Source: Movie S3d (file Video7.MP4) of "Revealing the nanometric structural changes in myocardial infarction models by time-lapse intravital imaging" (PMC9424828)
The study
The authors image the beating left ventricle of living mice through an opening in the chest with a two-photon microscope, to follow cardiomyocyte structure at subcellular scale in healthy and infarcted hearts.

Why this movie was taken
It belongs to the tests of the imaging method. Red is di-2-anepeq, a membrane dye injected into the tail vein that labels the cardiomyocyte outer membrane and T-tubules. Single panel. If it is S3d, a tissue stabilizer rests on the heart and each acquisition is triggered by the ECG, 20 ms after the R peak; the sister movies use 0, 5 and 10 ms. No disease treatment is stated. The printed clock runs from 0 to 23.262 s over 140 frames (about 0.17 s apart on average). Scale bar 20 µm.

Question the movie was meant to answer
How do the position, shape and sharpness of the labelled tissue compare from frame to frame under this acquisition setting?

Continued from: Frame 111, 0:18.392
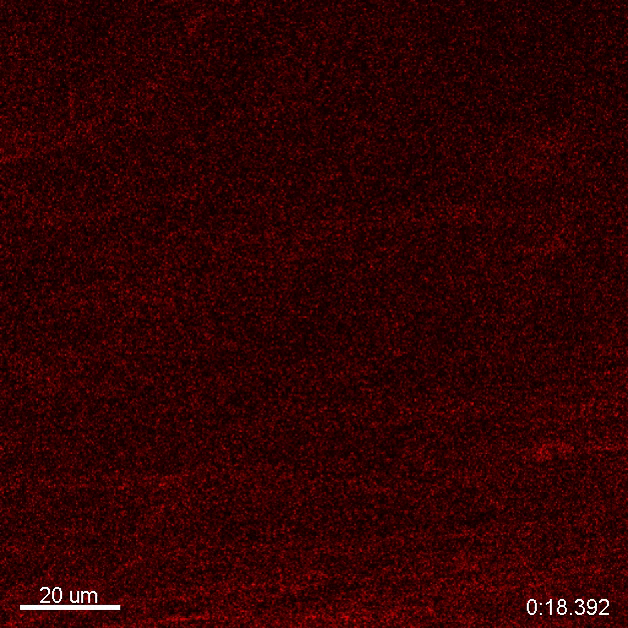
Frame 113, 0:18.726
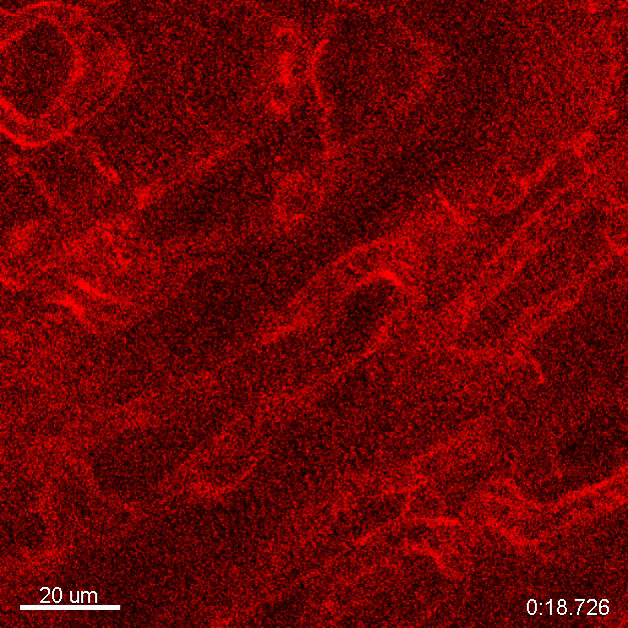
The ventricular wall has swung back into the imaged plane after its fourth excursion. At 18.561 s it was still out, leaving one faint oblique streak late in the scan, much as at 14.211 s; bright membranes return 0.17 s later, so the dye and cells are intact. All four excursions span two lost acquisitions and recover about 0.33 s after the first, yet recoveries come 5.2, 4.7 and 4.4 s apart. A fixed duration with an irregular interval suits a stereotyped movement such as a gasp or deep inflation. Ordinary breathing slipping against the acquisitions is less likely, because the 2 Hz step has kept the same phase throughout.

The recovering wall is probably also beating. Early nested rings, a beaded bright border and a C-shaped border all turn near the same scan line, implying that the whole tissue reversed direction, as at 14.372 s; below them, cardiomyocytes run obliquely and fairly straight. The blunt border in mid-field resembles the bright-capped one, but the match is not secure, and hazy borders suggest that depth has not settled. T-tubule striations are weaker than in resting views.

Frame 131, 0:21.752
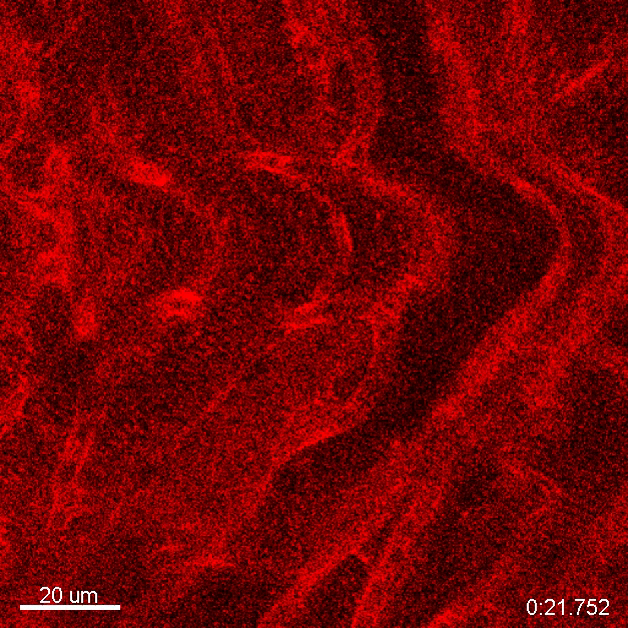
The ventricular wall returns toward rest for a fifth time and nearly stops. The bright-capped blunt border travels with its neighbouring cells by about 35 µm from 19.216 s, half of it in the first half second and under 1 µm in the last, with a 10-15 µm sideways step still in every third acquisition. The repeated path further favours elastic recoil after a recurring displacement. Depth probably settles too: the dark profile widens while the cap and a small elongated profile fade. A thin jagged line across the cell axis travels along until about 20.7 s, again fitting an intercalated disc.

Contraction still meets some scans. The folds are strong at 19.736 s, slight or absent at 20.226 and 20.733 s, then deep at 21.082 and 21.752 s and shallower at 21.242 s. At 21.752 s the dark profile and its neighbours turn near one scan line while its lower end stays straight. The wall probably reversed direction as one; the cells need not be bent. Both deep folds fall in acquisitions stamped about 15 ms late against the cadence and the shallower one about 7 ms late, so the beat still slips against the acquisition by a small, measurable amount.

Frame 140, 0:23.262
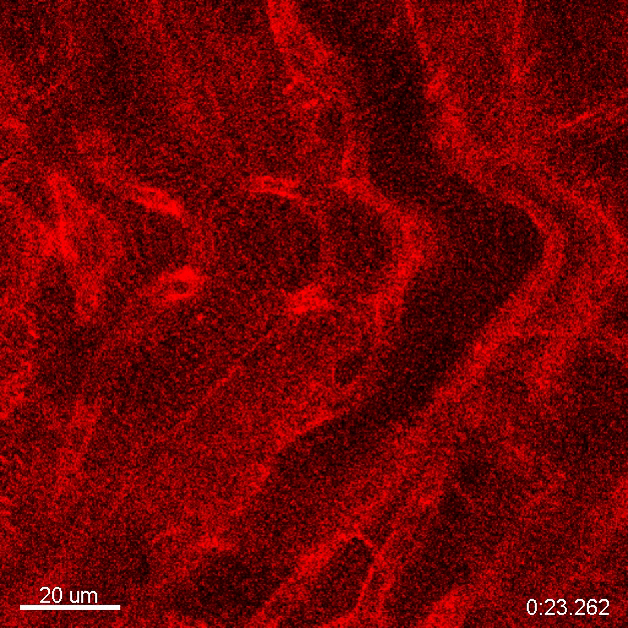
The ventricular wall ends the movie still beating around a recurring rest position. The folded cells of 21.752 s lie straight at 22.066 s. The dark profile, its forked junction and the bright cap then sit 10-15 µm to one side at 22.242 s, are back by 22.413 s, shift again at 22.746 s and return to within about 4 µm by 23.078 s. Spacing barely changes, so the cells are carried. These shifts, 0.5 s apart, continue the step seen in every third acquisition since the start, probably ventilated breathing.

At 22.413 s only the earliest-scanned channels fold into arcs. At 23.262 s the dark profile and its neighbours turn near mid-scan again, almost where they did at 21.752 s, and both acquisitions came about 15-17 ms late against the cadence. Contraction and recoil probably still slip against the acquisition, giving a recoverable but not reliably repeatable view.

No dropout is seen 4.9 s after the last began. That lies within the 4.4-5.2 s spacing already seen, so the shortening intervals were not a lasting trend and another excursion could simply be due after the movie ends.

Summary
The left ventricular wall is a sheet of electrically coupled cardiomyocytes threaded by capillaries. Action potentials travel along the membranes that di-2-anepeq labels, including the T-tubules, and trigger calcium release and shortening. That signalling is known from other work; this movie shows only the structure and its movement.

The wall repeatedly returned to a recognisable rest position, within about 10 µm (3.3-4.0, 6.5-8.3, 12.2-12.7, 17.4 and 21.2 s). Three movements disturbed it. Fast motion, probably contraction and recoil, folded borders in single scans (2.0, 3.2, 15.7, 17.7, 21.1, 21.8 and 23.3 s). A regular step of about 10-17 µm carried the tissue sideways in every third acquisition, 2 Hz, with the same phase from start to end; it fits ventilated breathing, also about 2 Hz in another study (PMC6079295). Larger excursions, probably gasps or deep inflations, carried the wall out of focus at 4.17, 9.35, 14.03 and 18.39 s. Each cost two acquisitions and recovered about 0.33 s after the first lost view. The tissue then slid about 35 µm over 2-3 s, quickly at first. The opening view matches those two acquisitions after a recovery, so another excursion probably ended just before the movie. The same cells came back, so there was no visible dye loss or injury.

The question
Position and shape are recoverable but not reliably repeatable. Two of three acquisitions nearly superimpose, the third is displaced, and some scans are folded. Sharpness ranges from T-tubule striations about 1.9-2.1 µm apart, faint in single frames but clear when 21 resting views are averaged, through hazy borders (9.682 s) to almost none (4.350 s). Where folds occur, they fall deeper in the scan the later the acquisition is stamped against the steady 0.167 s cadence (rank correlation about 0.77), so beat and scan slip by roughly 20 ms. About six acquisitions per second fits one per beat and differs from the continuous recordings in the set, but without the ECG I cannot confirm the 20 ms delay. Three sister movies with similar tissue and cadence show dropouts of similar spacing, so these probably do not depend on one acquisition setting.

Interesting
1. The excursions have a constant duration but irregular intervals (5.2, 4.7 and 4.4 s, then none for 4.9 s), followed by slow return. They start at any point of the 2 Hz step, so they look like a separate drive, perhaps a gasp against the ventilator, with viscoelastic recoil. Confidence is moderate for a separate drive and low for its source. Test: record airway pressure and ECG, pause the ventilator briefly, and track depth.

2. The large dark profile beside the fork (7.506, 18.216 and 23.262 s) shows little or no striation even after averaging, although equally dim cells nearby are clearly striated. The bright-capped blunt profile beside it also lacks clear striations. They could be cells cut where few T-tubules are labelled, or vessels or clefts. Confidence is low. Test: add a plasma tracer and a cardiomyocyte reporter, and take a gated z-stack.

3. Thin jagged lines across the cell axis travel with the tissue (7.506 s, and after the third and fourth excursions). They may be intercalated discs, where cells couple electrically and mechanically, and which a membrane stain shows in the living mouse ventricle (PMC7153594). Confidence is moderate; capillary branches are an alternative. Test: stain the same region for N-cadherin and connexin-43.

